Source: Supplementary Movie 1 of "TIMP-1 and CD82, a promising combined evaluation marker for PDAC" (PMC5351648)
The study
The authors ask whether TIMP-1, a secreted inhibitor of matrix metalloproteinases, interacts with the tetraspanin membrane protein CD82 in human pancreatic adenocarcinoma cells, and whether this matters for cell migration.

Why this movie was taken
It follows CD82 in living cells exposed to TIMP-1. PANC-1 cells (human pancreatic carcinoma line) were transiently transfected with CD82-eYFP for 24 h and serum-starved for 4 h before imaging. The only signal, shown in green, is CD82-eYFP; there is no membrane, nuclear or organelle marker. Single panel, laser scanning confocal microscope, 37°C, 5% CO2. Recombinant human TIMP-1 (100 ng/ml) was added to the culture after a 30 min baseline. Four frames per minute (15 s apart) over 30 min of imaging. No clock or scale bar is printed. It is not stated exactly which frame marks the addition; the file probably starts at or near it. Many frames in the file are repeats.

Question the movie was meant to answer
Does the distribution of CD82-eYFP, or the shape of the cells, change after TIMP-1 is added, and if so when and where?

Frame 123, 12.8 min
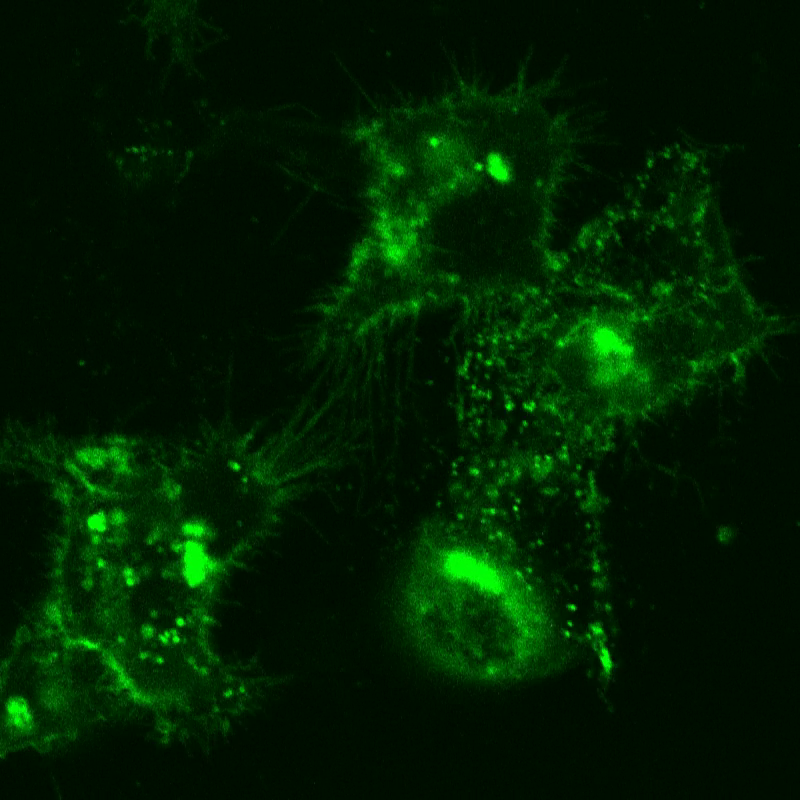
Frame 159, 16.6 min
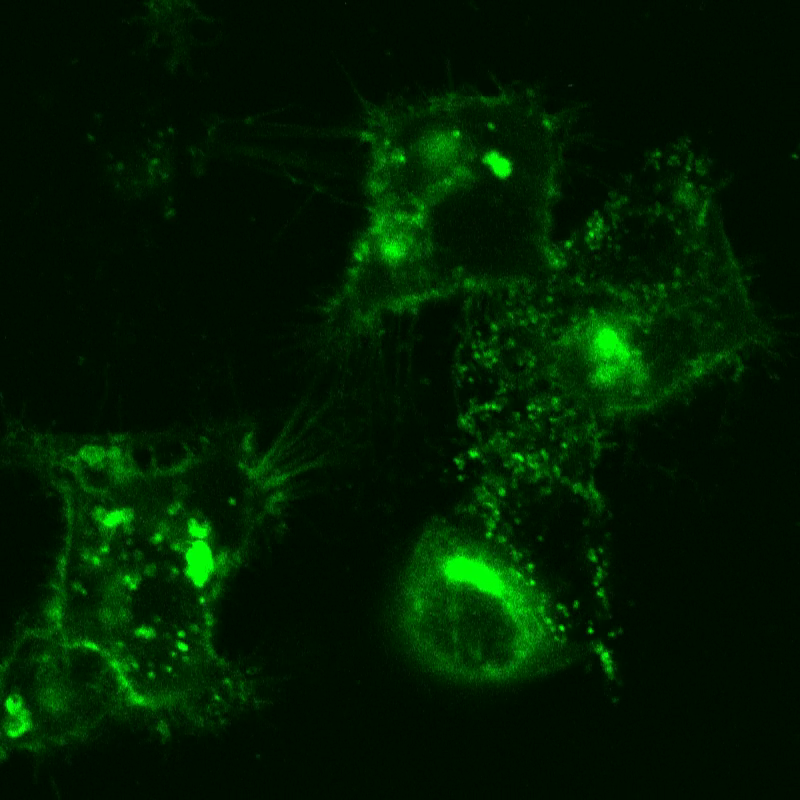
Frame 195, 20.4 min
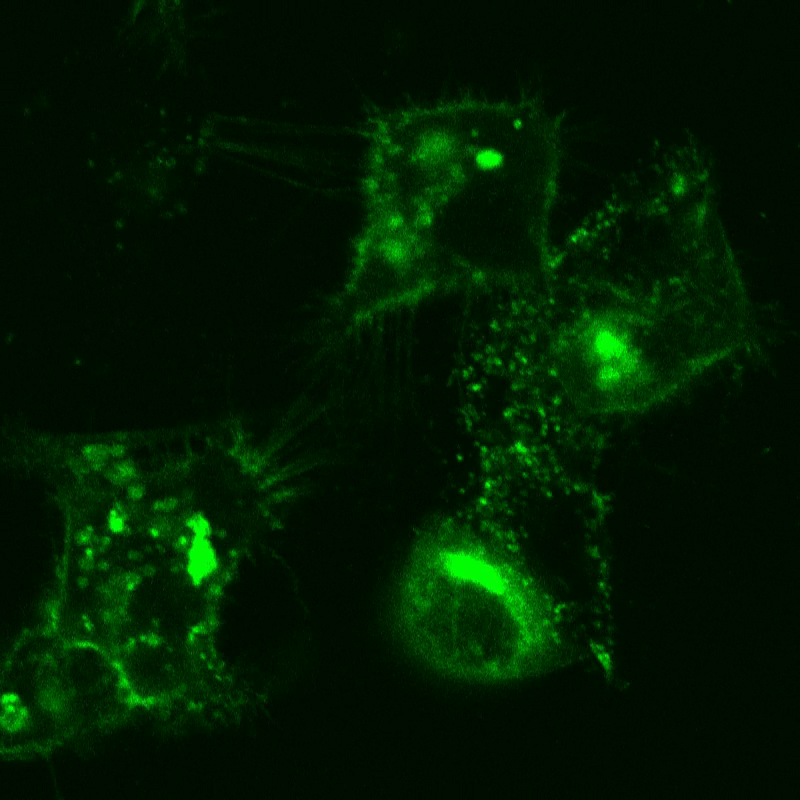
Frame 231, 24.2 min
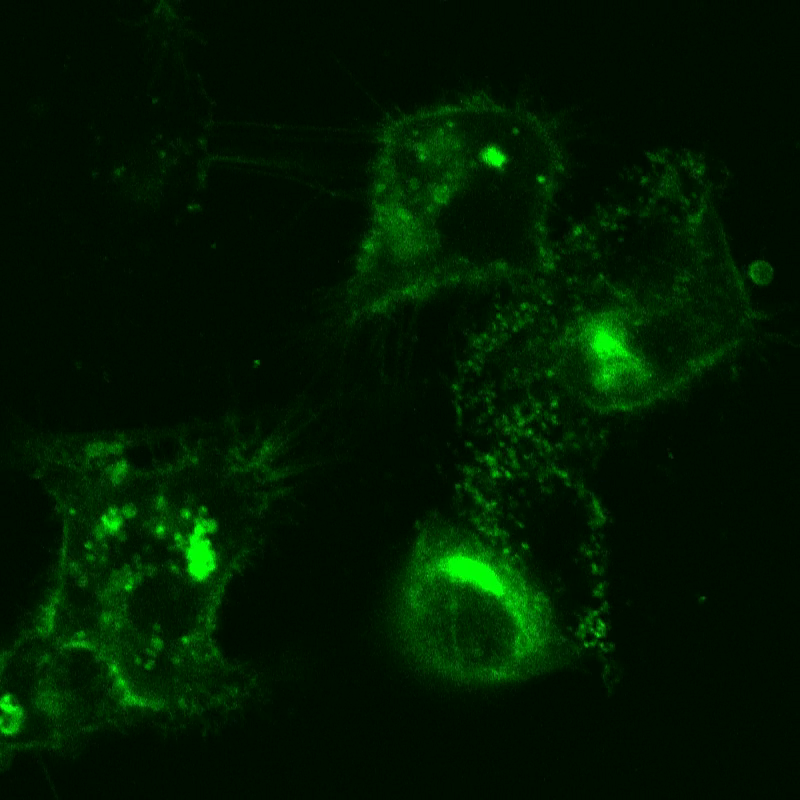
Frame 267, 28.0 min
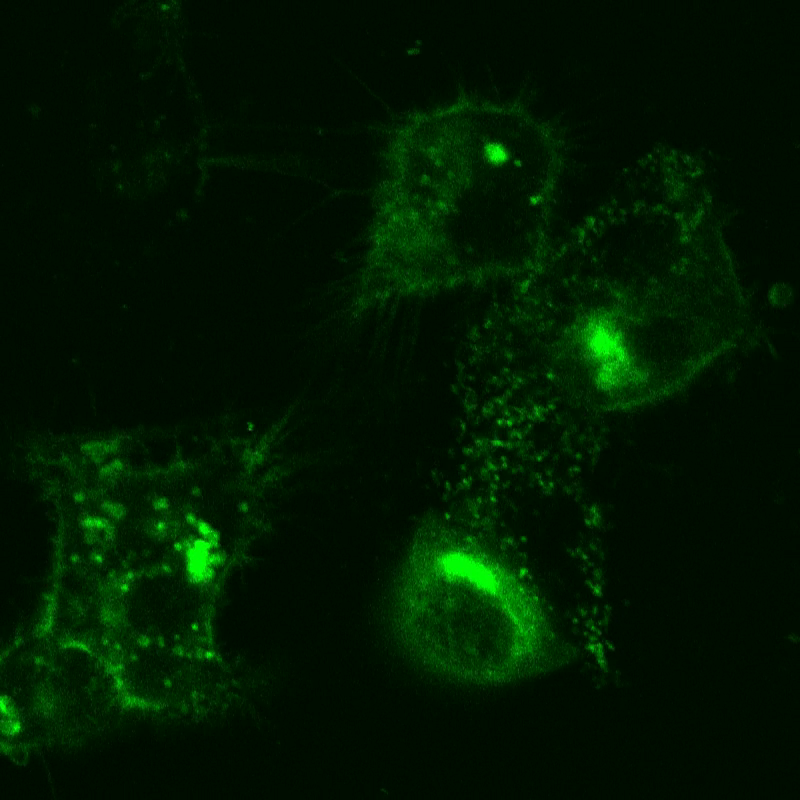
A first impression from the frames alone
The contracting upper cell loses one set of bridges while another straightens and apparently coalesces into one or two cables. Seen: from about 12-15 min the fibre bundle toward the lower-left cell thins and the foot withdraws. Over the same minutes a hazy veil toward the upper-left neighbour resolves into several straight fibres. These end near a short bar on that neighbour's edge around 20-24 min, and by about 26-30 min they look like one dominant line. Known: retraction fibres can bear tension, and adhering membrane fibres can zip together. Inference: load may pass from the released side to the remaining tether, with fibres zipping where they anchor on the neighbour. If so, neighbour contacts and not only the added ligand set the shape and timing of the retraction. A rising optical section could hide some fibres and mimic merging.

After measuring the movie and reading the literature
Two bridges converge; load transfer and fusion unproven
In the one cell studied, two of three strands to a neighbour draw closer together, but the other bundle only dims rather than disappears, and neither fusion nor a shift of load between the two sides is shown.

The key tests of the proposed mechanism cannot be run: there is no force reading, cut bridge, z-stack or control movie. Everything here is one cell pair in one movie.

The first reader saw an upper cell lose one set of bridges while another straightened and joined into one or two cables, and proposed that load passed between them. One part holds. Of the two adjacent strand pairs reaching the faint neighbour, one converges: the middle and lower strands close from about 19 to 6-8 px at x=260, while the upper-middle pair widens. Since strands seen together move relative to one another, this is not defocus alone.

Whether the two strands fuse is undecided. A two-line fit succeeds in 22 of 25 late tests, but it also succeeds in 11 of 25 on a nominally single strand, so I cannot use it to claim that both persist. Their combined intensity does not rise. The bright bar at the neighbour's edge shifts by a similar distance, so a sliding anchor is enough to explain convergence.

The other part is overstated. The lower-left bundle dims to 0.12 of its early signal, yet strands remain detectable at 6 of 6 positions along it in every time block. The foot does withdraw, mostly before the stated time. Fading of three of four other ventral structures suggests bleaching and perhaps a rising focal plane, but the fourth fades less, an isolated ventral fibre keeps about half its signal, and a nuclear focus proxy rises only weakly. So I do not claim focus as the established cause, and some true thinning is possible. Fibres on the left flank are not new: a straight band is visible in frames 1-8 and similar fibres in the paper's 0-min panel. The frame-10 step is mainly gain.

Load transfer has timing in its favour: left fibres sharpen as the bundle dims. Against it, the one flank measured stays near x=360 through most of the bundle's loss and then moves away from the tether. Stretch by cell movement is at least as good an account; cause remains untested.

The paper describes filopodial retraction; Fig. 4f, the only figure of this experiment, measures spots, not bridges. The nearest opened work is axon-shaft zippering, where tension opposes zippering, and tensed nanotubes with Y-branches. What is left is a single example of converging tethers in another cell type.

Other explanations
(a) Load passing from the lower-left bundle to the left tether, about 0.08. For: left ridge rises 0.56 > 0.90 while the bundle falls 0.52 > 0.17. Against: in 1 of 1 flank the edge (y=160) stays at x about 360 during frames 109-212, then moves away from the tether to 383; the bundle is not detached. A stiff or substrate-anchored flank could hide a load change. No force was measured.
(b) Adhesive zipping or fusion of middle and lower strands, about 0.2. For: approach closes first near the neighbour and later toward the cell; a Y-shaped junction lies near x=335. Against: summed intensity at x=240 does not rise (236 > 206), and sliding anchors give the same geometry. The persistent two-line fit is NOT evidence against it, because the control failed.
(c) Focus or display change alone, about 0.12. For: ventral structures fade together. Against: relative motion of strands seen together; weak focus proxy; the frame-10 step is mainly gain.
(d) TIMP-1 effect on bridges: untestable here.

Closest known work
Nearest opened: PMC5478281 (passages), axon shafts zipper with moving Y-vertices when adhesion beats tension. Same geometry; there it is in axons with measured forces, and tension favours unzippering. Left as new: only that two of three CD82-positive strands between one pair of PANC-1 cells converge.
PMC9806176 (passages opened): intercellular tubes of urothelial cancer cells behave as tensed membrane tubes and form Y-branches when pulled by tweezers; spontaneous convergence not seen in the passages read.
PMC3522597 (passages opened): CD82 reduces retraction and gives long tails; no bridges in passages read.
PMC9950420 (not opened): tetraspanin 4 on retraction fibres.
PMC5988567 (not opened): force redistribution on cell contact.

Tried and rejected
Withdrawn after checks: (1) that frame 10 is a change of optical section; it is mainly a gain step. (2) That persisting two-line fits show non-fusion; single-strand control gave false or ambiguous calls in 11 of 25 late tests. (3) A firmly rising focal plane; the nuclear proxy is weak. The fixed-box nuclear ratio of the upper cell was not used, as that cell moves. Duplicate frames removed. Chained drift of about 12 px was not applied; gaps between strands were used. Single-frame two-Gaussian fits were unstable. Clipped cell-edge rows were not quoted; frame 49, a noise outlier, was excluded from ridge curves. Searches for spontaneous bridge coalescence found no direct match.

